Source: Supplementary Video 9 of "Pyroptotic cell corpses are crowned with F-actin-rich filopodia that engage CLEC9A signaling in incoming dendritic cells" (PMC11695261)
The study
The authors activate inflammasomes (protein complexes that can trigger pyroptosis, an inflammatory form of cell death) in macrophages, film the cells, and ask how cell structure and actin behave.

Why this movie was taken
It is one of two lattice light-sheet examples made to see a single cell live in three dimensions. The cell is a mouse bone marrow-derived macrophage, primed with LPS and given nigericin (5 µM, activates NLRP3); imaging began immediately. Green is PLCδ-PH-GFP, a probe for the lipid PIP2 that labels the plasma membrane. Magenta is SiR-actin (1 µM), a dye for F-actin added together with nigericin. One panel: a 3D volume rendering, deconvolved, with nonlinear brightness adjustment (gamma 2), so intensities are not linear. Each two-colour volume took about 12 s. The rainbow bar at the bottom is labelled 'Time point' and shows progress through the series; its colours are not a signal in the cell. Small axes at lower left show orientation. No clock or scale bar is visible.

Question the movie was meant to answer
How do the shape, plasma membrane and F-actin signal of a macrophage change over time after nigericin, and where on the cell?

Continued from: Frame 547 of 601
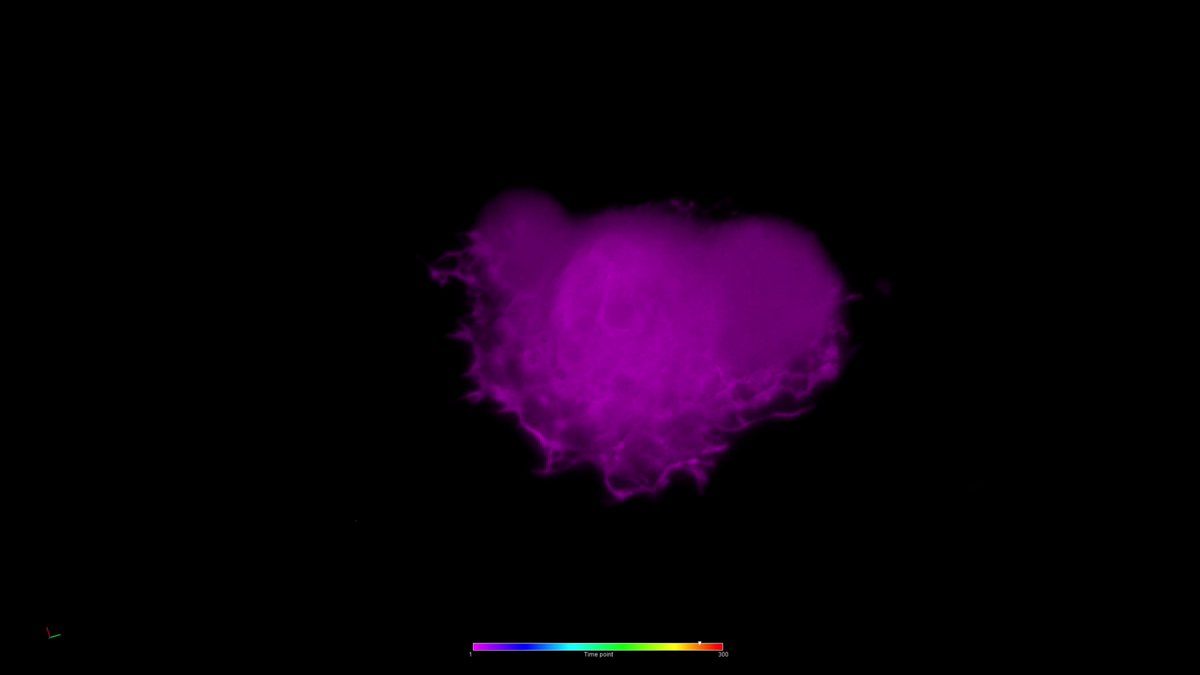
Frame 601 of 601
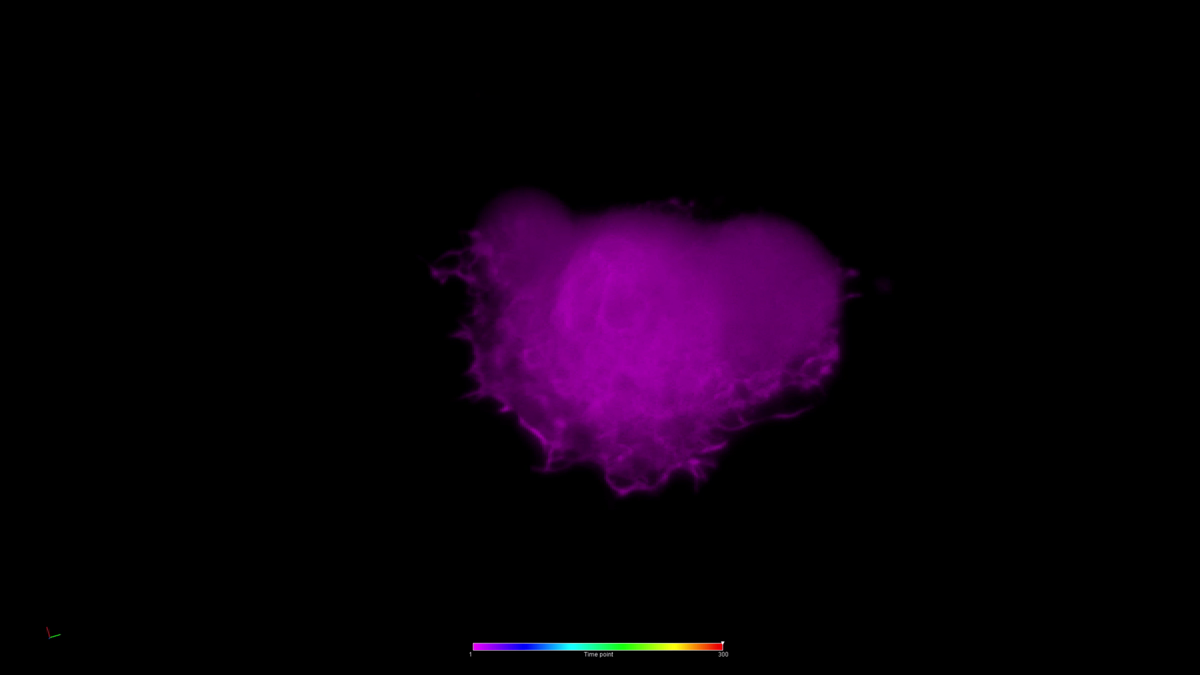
The dead macrophage has reached a near-static physical end state. Over about five and a half minutes, the flank mound and opposite bulge no longer enlarge measurably, so the osmotic swelling I inferred has probably run close to balance, or leakage now matches water entry. The balloons keep smooth outlines with no visible actin rim.

Only loose edge strands move: one below the mound briefly bends into a loop with the neighbouring mesh and then opens again, while small prongs beside the mound flicker in position. This fits passive drifting of partly detached strands rather than renewed protrusion. Most of the skirt stays in place, so its residual F-actin is probably still adherent. SiR-actin stops rising and slips by a few per cent overall, and some lower strands and the internal rim look softer, perhaps from bleaching, slow actin breakdown or diffuse dye masking them.

PLCδ-PH remains absent. Across the movie, ruffling gave way to spikes as PLCδ-PH left the margin, SiR-actin then began to enter the body, PLCδ-PH was lost from the body about a minute later, and ballooning mostly followed; gasdermin's role and cortical actin loss remain inferred.

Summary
Nigericin drives potassium loss and NLRP3 activation; in other work, caspase-1 then opens gasdermin D pores and NINJ1 ruptures the membrane. At about 12 s per volume (two movie frames), the series spans about 60 min.

For nearly 38 min, the macrophage repeatedly extends thin sheets and folds them into PLCδ-PH-bright ruffles, probably through Arp2/3-driven actin assembly and myosin pulling, and its projected area grows about 2.5-fold. Brief rounded bulges resolve without ballooning, so the cell remains functional.

At about 38 min, ruffling stops, fine spikes sprout around the margin and PLCδ-PH begins to leave the edge and then the lamella, leaving a domed body, beads and remnants. SiR-actin begins rising in the body at about 39 min. PLCδ-PH disappears from the body by about 40 min and from most beads over the next several minutes, while SiR-actin fills the remnant. This fits permeabilisation and dye entry.

Two smooth balloons enlarge, mostly from 40 to 47 min, slow by about 55 min, then stop. A spiky peripheral mesh holds the outline until the end.

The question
The movie answers this partly. It shows shape clearly: edge-wide ruffling and spreading (frames 1-377), spikes and loss of PLCδ-PH from the periphery (379-397), then ballooning on opposite flanks (401-547). PLCδ-PH leaves the margin first, then the dome and mound, and the outer beads last, but PIP2 hydrolysis, probe leakage and membrane loss cannot be separated. The lamella did not simply collapse: the later SiR-actin skirt covers about nine tenths of the earlier outline.

F-actin is answered poorly. Before lysis SiR-actin labels only a small patch, present from the start, and a few fainter spots; it shows no cortical network and no visible loading. It then rises through the body (from 389), outward into the skirt, and reveals edge strands and basal mesh, but no clear rim on the balloons. Its rise starts before PLCδ-PH dims over the dome, so unmasking does not explain it. Because loading changes with permeability, and gamma hides dim signal, cortical actin loss is inferred. This is one cell, without an untreated control.

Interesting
1. Ruffles give way to fine spikes about two minutes before PLCδ-PH is lost from the body. The spikes reach beyond the previous outline, so they are probably filopodia rather than only retraction fibres; another nigericin-treated macrophage of this study also sprouts filopodia before lysis. I am fairly sure of the switch; its trigger, perhaps calcium, is a guess. Test with genetically encoded F-actin and lipid-independent membrane markers, calcium imaging and propidium iodide, with and without gasdermin D or NINJ1, and with formin or Arp2/3 inhibitors.

2. Peripheral strands hold their places for about 17 min after lysis while adjacent balloons swell. Filopodial or adhesion-linked F-actin may outlast the cortex and direct swelling to unsupported membrane. I am fairly sure of the pattern, less of the cause. Test by phalloidin and vinculin or talin staining of cells fixed at set times, and by osmotic protectants.

3. Outer beads keep PLCδ-PH for minutes after the body loses it, so they may be resealed vesicles with intact PIP2. Confidence is low to moderate. Test whether they exclude propidium-sized or larger dyes, and whether blocking ESCRT-III reduces them.

